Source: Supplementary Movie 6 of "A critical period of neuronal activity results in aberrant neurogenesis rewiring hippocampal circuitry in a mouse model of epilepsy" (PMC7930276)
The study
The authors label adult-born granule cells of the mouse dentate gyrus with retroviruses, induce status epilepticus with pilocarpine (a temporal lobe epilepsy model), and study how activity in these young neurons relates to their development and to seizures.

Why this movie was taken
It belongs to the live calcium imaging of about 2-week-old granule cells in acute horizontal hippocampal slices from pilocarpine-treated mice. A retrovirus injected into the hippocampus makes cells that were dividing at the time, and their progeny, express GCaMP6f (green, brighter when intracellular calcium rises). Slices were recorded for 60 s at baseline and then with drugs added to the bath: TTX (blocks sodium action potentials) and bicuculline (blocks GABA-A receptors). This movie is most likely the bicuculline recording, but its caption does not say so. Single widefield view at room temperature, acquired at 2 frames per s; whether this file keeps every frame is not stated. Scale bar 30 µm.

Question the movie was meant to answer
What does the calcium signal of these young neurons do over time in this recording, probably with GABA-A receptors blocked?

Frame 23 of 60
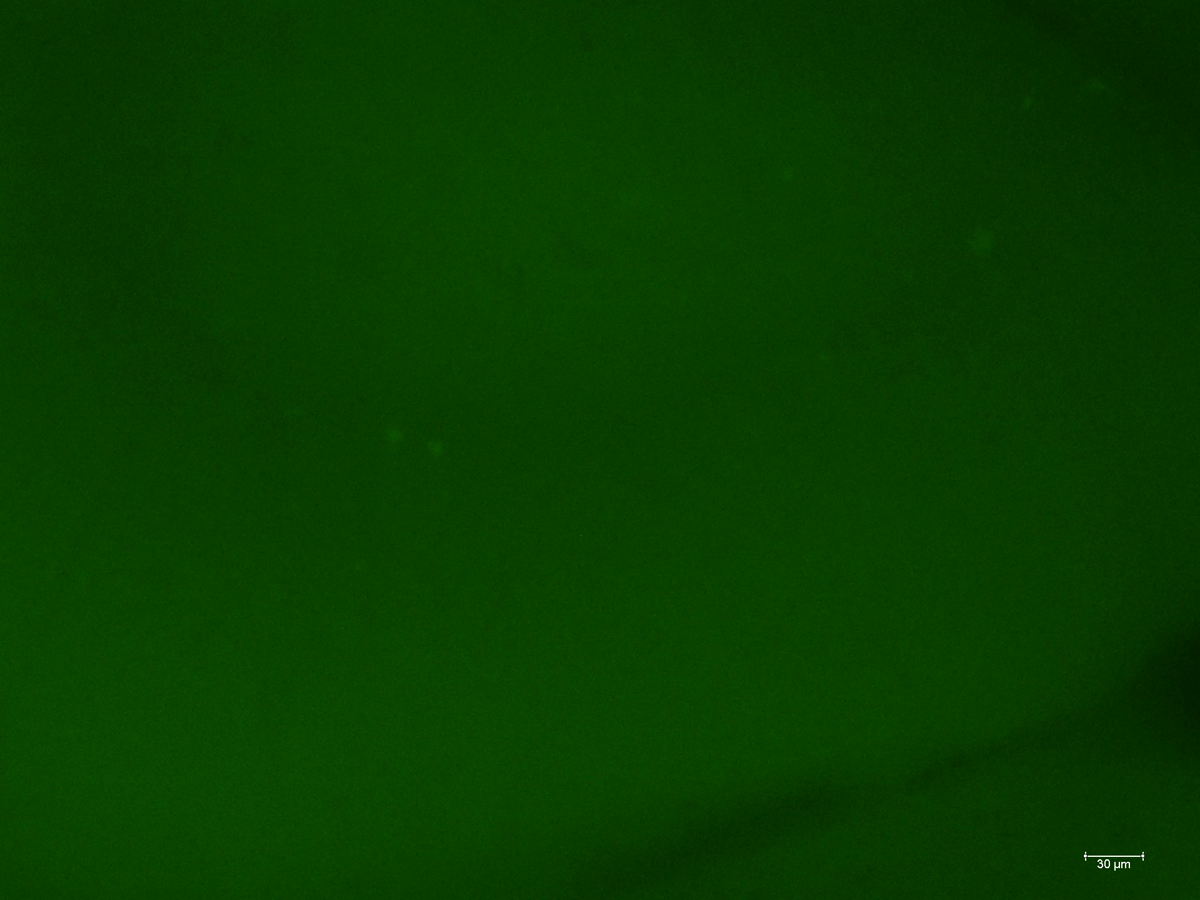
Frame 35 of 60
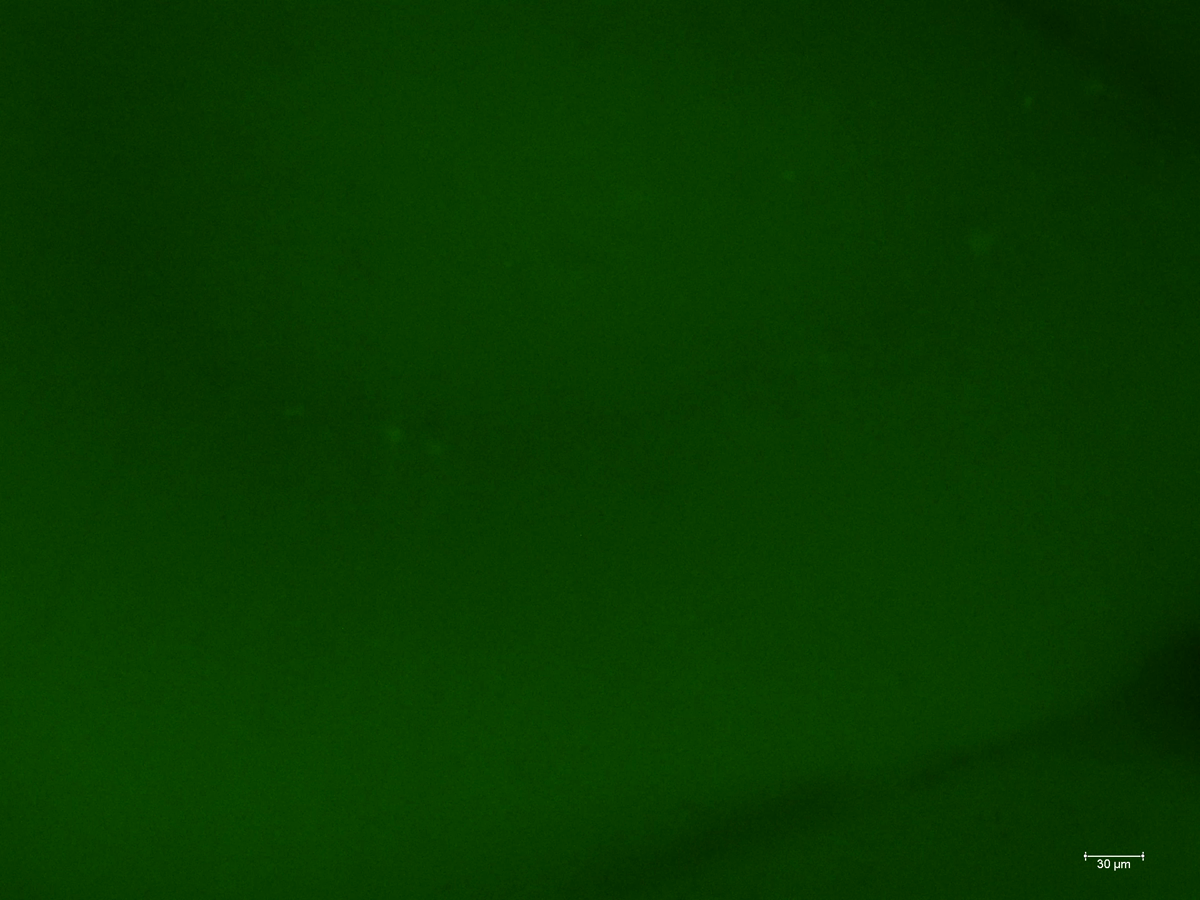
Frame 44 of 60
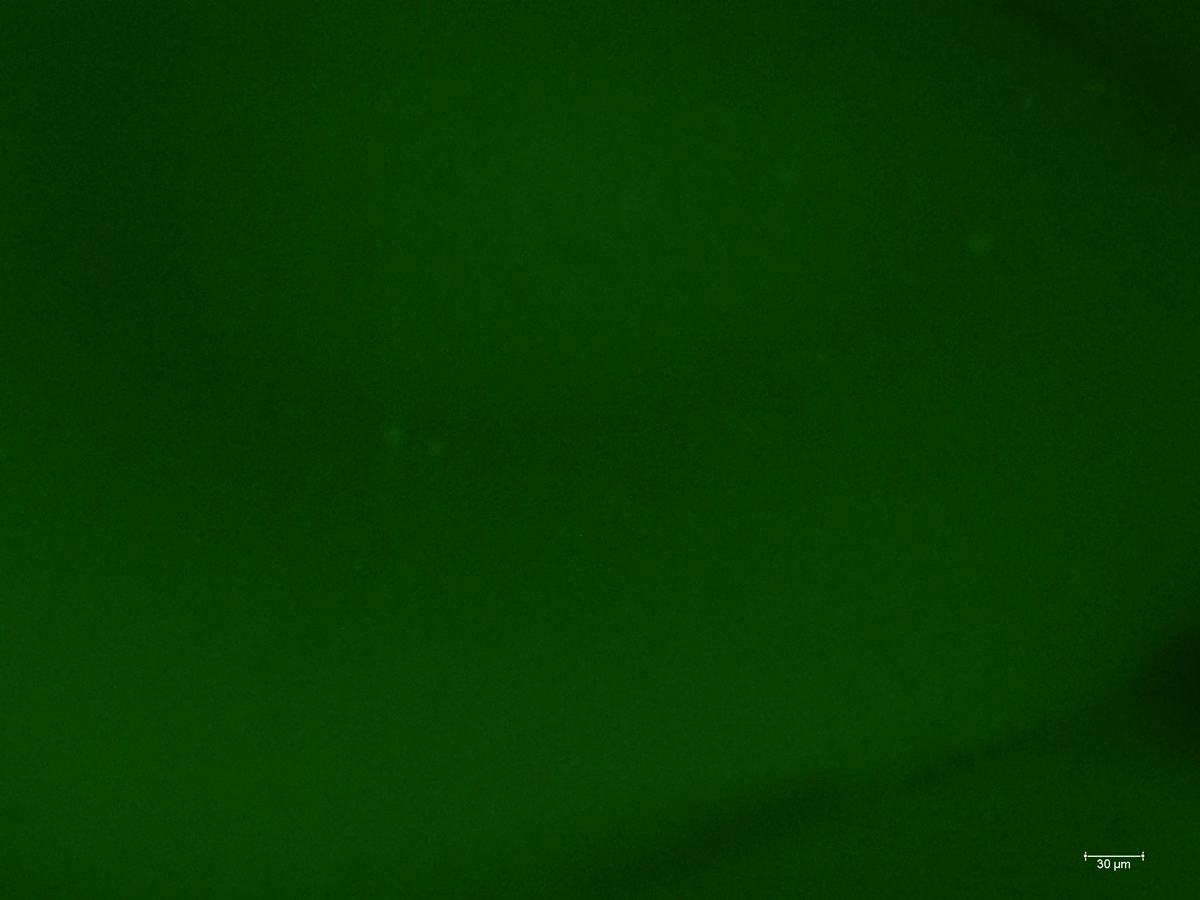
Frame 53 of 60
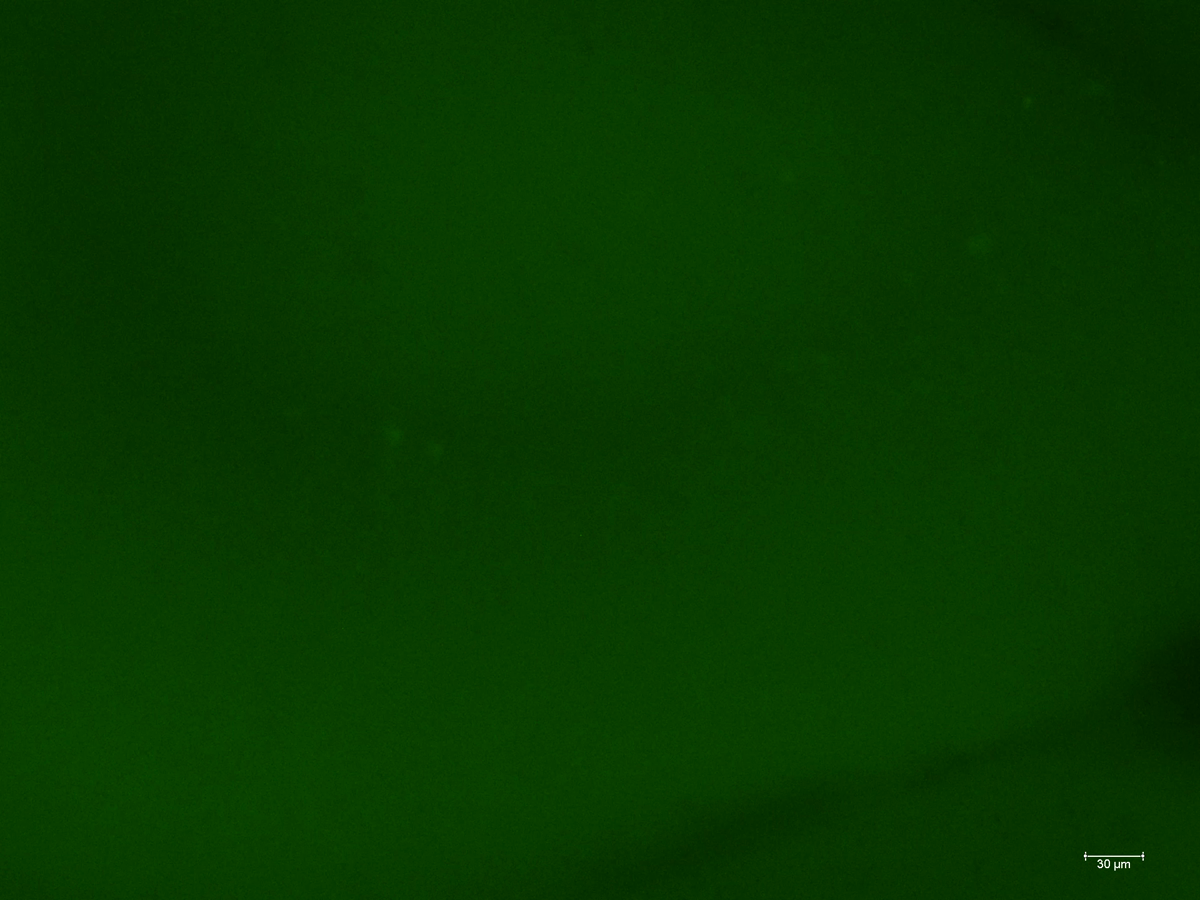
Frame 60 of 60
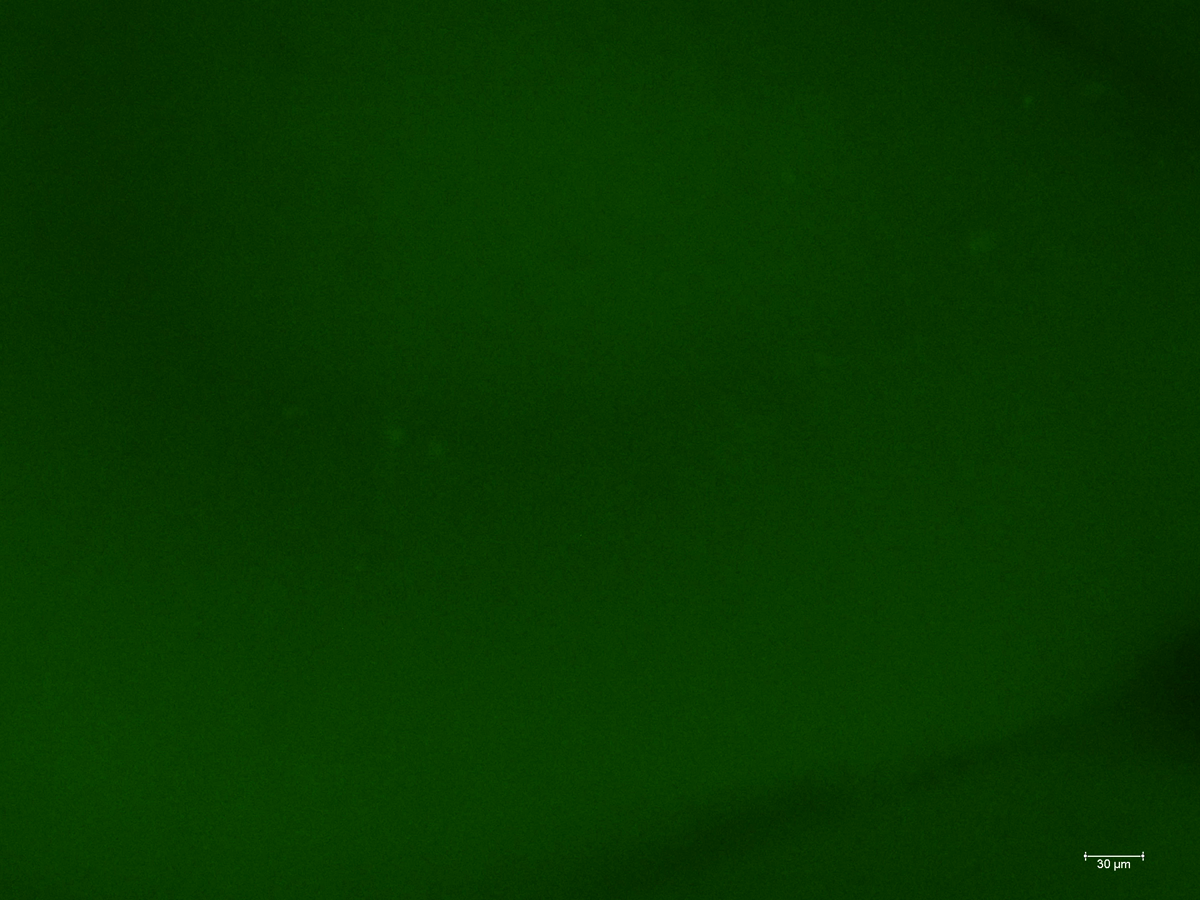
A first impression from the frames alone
The cell makes brief transients here but a long plateau in the companion recording. Seen here: only two short, fully reversible events. From the earlier summary: the same cell holds a plateau for nearly 30 frames in Movie 4 and shows no transient in Movie 5. Inference: if the three are baseline, TTX and bicuculline, GABA-A signalling may sustain prolonged depolarisation while another drive still starts brief bursts. That would separate what starts an event from what maintains it in young neurons after status epilepticus. Established: GABA can depolarise granule cells of this age. The drug identities and order are not stated, and incomplete TTX washout, rundown or chance could give the same difference.

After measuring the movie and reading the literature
Brief bursts here, long plateau in companion movie
One young neuron gives two short calcium bursts in this recording and a plateau of about 33 frames in another recording of the same slice, but this is a single cell with unlabelled drugs, and two cells in another slice also fire only short bursts without any drug, so a role for GABA in holding the plateau is not shown.

What cannot be tested comes first: the movies carry no drug labels, only 1 cell can be compared, and no vehicle time control was found. The cause of the difference is therefore open.

What is seen holds up. The smaller cell of a pair makes two short calcium events in Movie 6, peaking at frames 15 and 18 and gone by about frame 24, far above the excursions of random regions. In Movie 4 the same cell, confirmed by alignment, makes one brief event and then a plateau: 33 frames above half maximum, against 3 in Movie 6. In Movie 5 it is silent, although that file has the highest gain.

The proposal is that GABA-A signalling prolongs an event that another drive starts. Three results weaken it. Brief events also occur in Movie 4, with a decay of 1.8 frames against 2.0 and 2.2 in Movie 6. Two cells in Movie 7, a pilocarpine baseline, fire only brief events with no drug; one fires five. Their decays are somewhat faster, 1.2 to 1.9 frames, and they are different cells in another slice. Finally, if Movie 5 is TTX, a minute without a plateau occurs with GABA-A receptors open.

Other evidence favours the proposal. The plateau starts with a step and dip resembling the Movie 6 pair, at a similar size after contrast correction. The paper's traces show sustained signals dropping at bicuculline, and added GABA raises baseline calcium in sham cells. I saw no cell change between plateau and brief-only firing without a change of recording. So I keep GABA maintenance as a rival at about 25%, below spontaneous variability at about 55%.

The labels are also uncertain. Movies 5 and 6 are cited together, and no plotted bicuculline trace resembles Movie 6. Its burst is far larger than the plotted event amplitudes, but Movie 4 is off the plotted range too. Drift does not join the files into one run.

The paper already separates fast from sustained events, ties the sustained form to GABA, and reports a few events that outlast bicuculline in pilocarpine cells. The nearest outside paper opened describes intrinsic calcium entry in very young granule cells. What is left as new is a duration difference in 1 cell. Event durations across all recorded cells, with labels and vehicle controls, would decide it.

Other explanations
1. GABA-A block shortens events by removing maintenance: about 25%. For: text and Fig. 5g (sustained level drops at bicuculline in most pilo traces), residual brief events in pilo, and exogenous GABA producing plateaus in sham cells (Fig. S8c). The plateau's first step (24.5-36) is near the rescaled Movie 6 peak (about 40), as if a similar start were cut short. Against: n=1; label not stated per movie; no plateau in Movie 5; brief-only firing without drug in 2 Movie 7 cells; no vehicle control.
2. Movie 6 is not bicuculline, or order differs: about 10%. For: Movies 5 and 6 are cited together without assignment; no Fig. 5g bicuculline trace shows such a burst, and its dF/F by the paper's formula is about 4 against at most about 0.25 in Fig. 5i; drift does not chain the three files into one run. Against: Movie 4 dF/F (about 16) is also off the plotted range, so the mismatch is not special to Movie 6.
3. Rundown, bleaching, phototoxicity as main cause: about 8%. For: no time control. Against: if order is 4-5-6, Movie 5 is silent and Movie 6 active, so loss is not monotonic.
4. Focus, display or compression artefact: under 2%. Against: local, abrupt, far above random-ROI noise, and duration independent of linear gain.

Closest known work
Nearest: PMC7930276, the source (opened). Same: fast versus sustained events, sustained form tied to GABA, a few bicuculline-resistant events in pilo cells. Left as new: only the within-cell comparison of duration, n=1.
PMC7084234 (passages opened): very young adult-rat granule cells; intrinsic membrane oscillations and T-type channels raise calcium. Same: a non-synaptic calcium source. Differs: rat, non-epileptic, patch clamp, no burst-versus-plateau comparison in the passages read.
PMC7326496 (passages opened): slow GABA-A currents by spillover in newborn granule cells. Differs: evoked currents, decay tens to hundreds of ms.
PMC11452489 (opened, but the searched words returned only reference-list passages): abstract says calcium transients mostly report plateau depolarizations in cultured neurons.
PMC3924035, PMC8766374, PMC11974363: listings only, not opened.

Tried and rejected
Recording order from drift, bleaching and sharpness: no order chains cleanly, so unknown. Matching cell A to Fig. 5g: no match. Display gain as cause: explains part of the amplitude difference, not duration or Movie 5 silence. Synchronous events in Movie 6: none. Corner spot D rise in Movie 5: background clipping. Automatic event screen: finds cell A in Movies 4 and 6 and the Movie 7 cells, but misses the visibly active Movie 1 cell, so its negatives were discarded; a third Movie 7 hit (482,398) shares the times of cell 1 and is probably its process. Withdrawn from my first version: a Poisson chance estimate (one event is too little), the Movie 1 burst length of 8 frames (measured 6 above half), and use of the steady bright Movie 7 cell (60±4 grey levels) as a plateau, since without a rise or fall it may simply be bright or unhealthy.

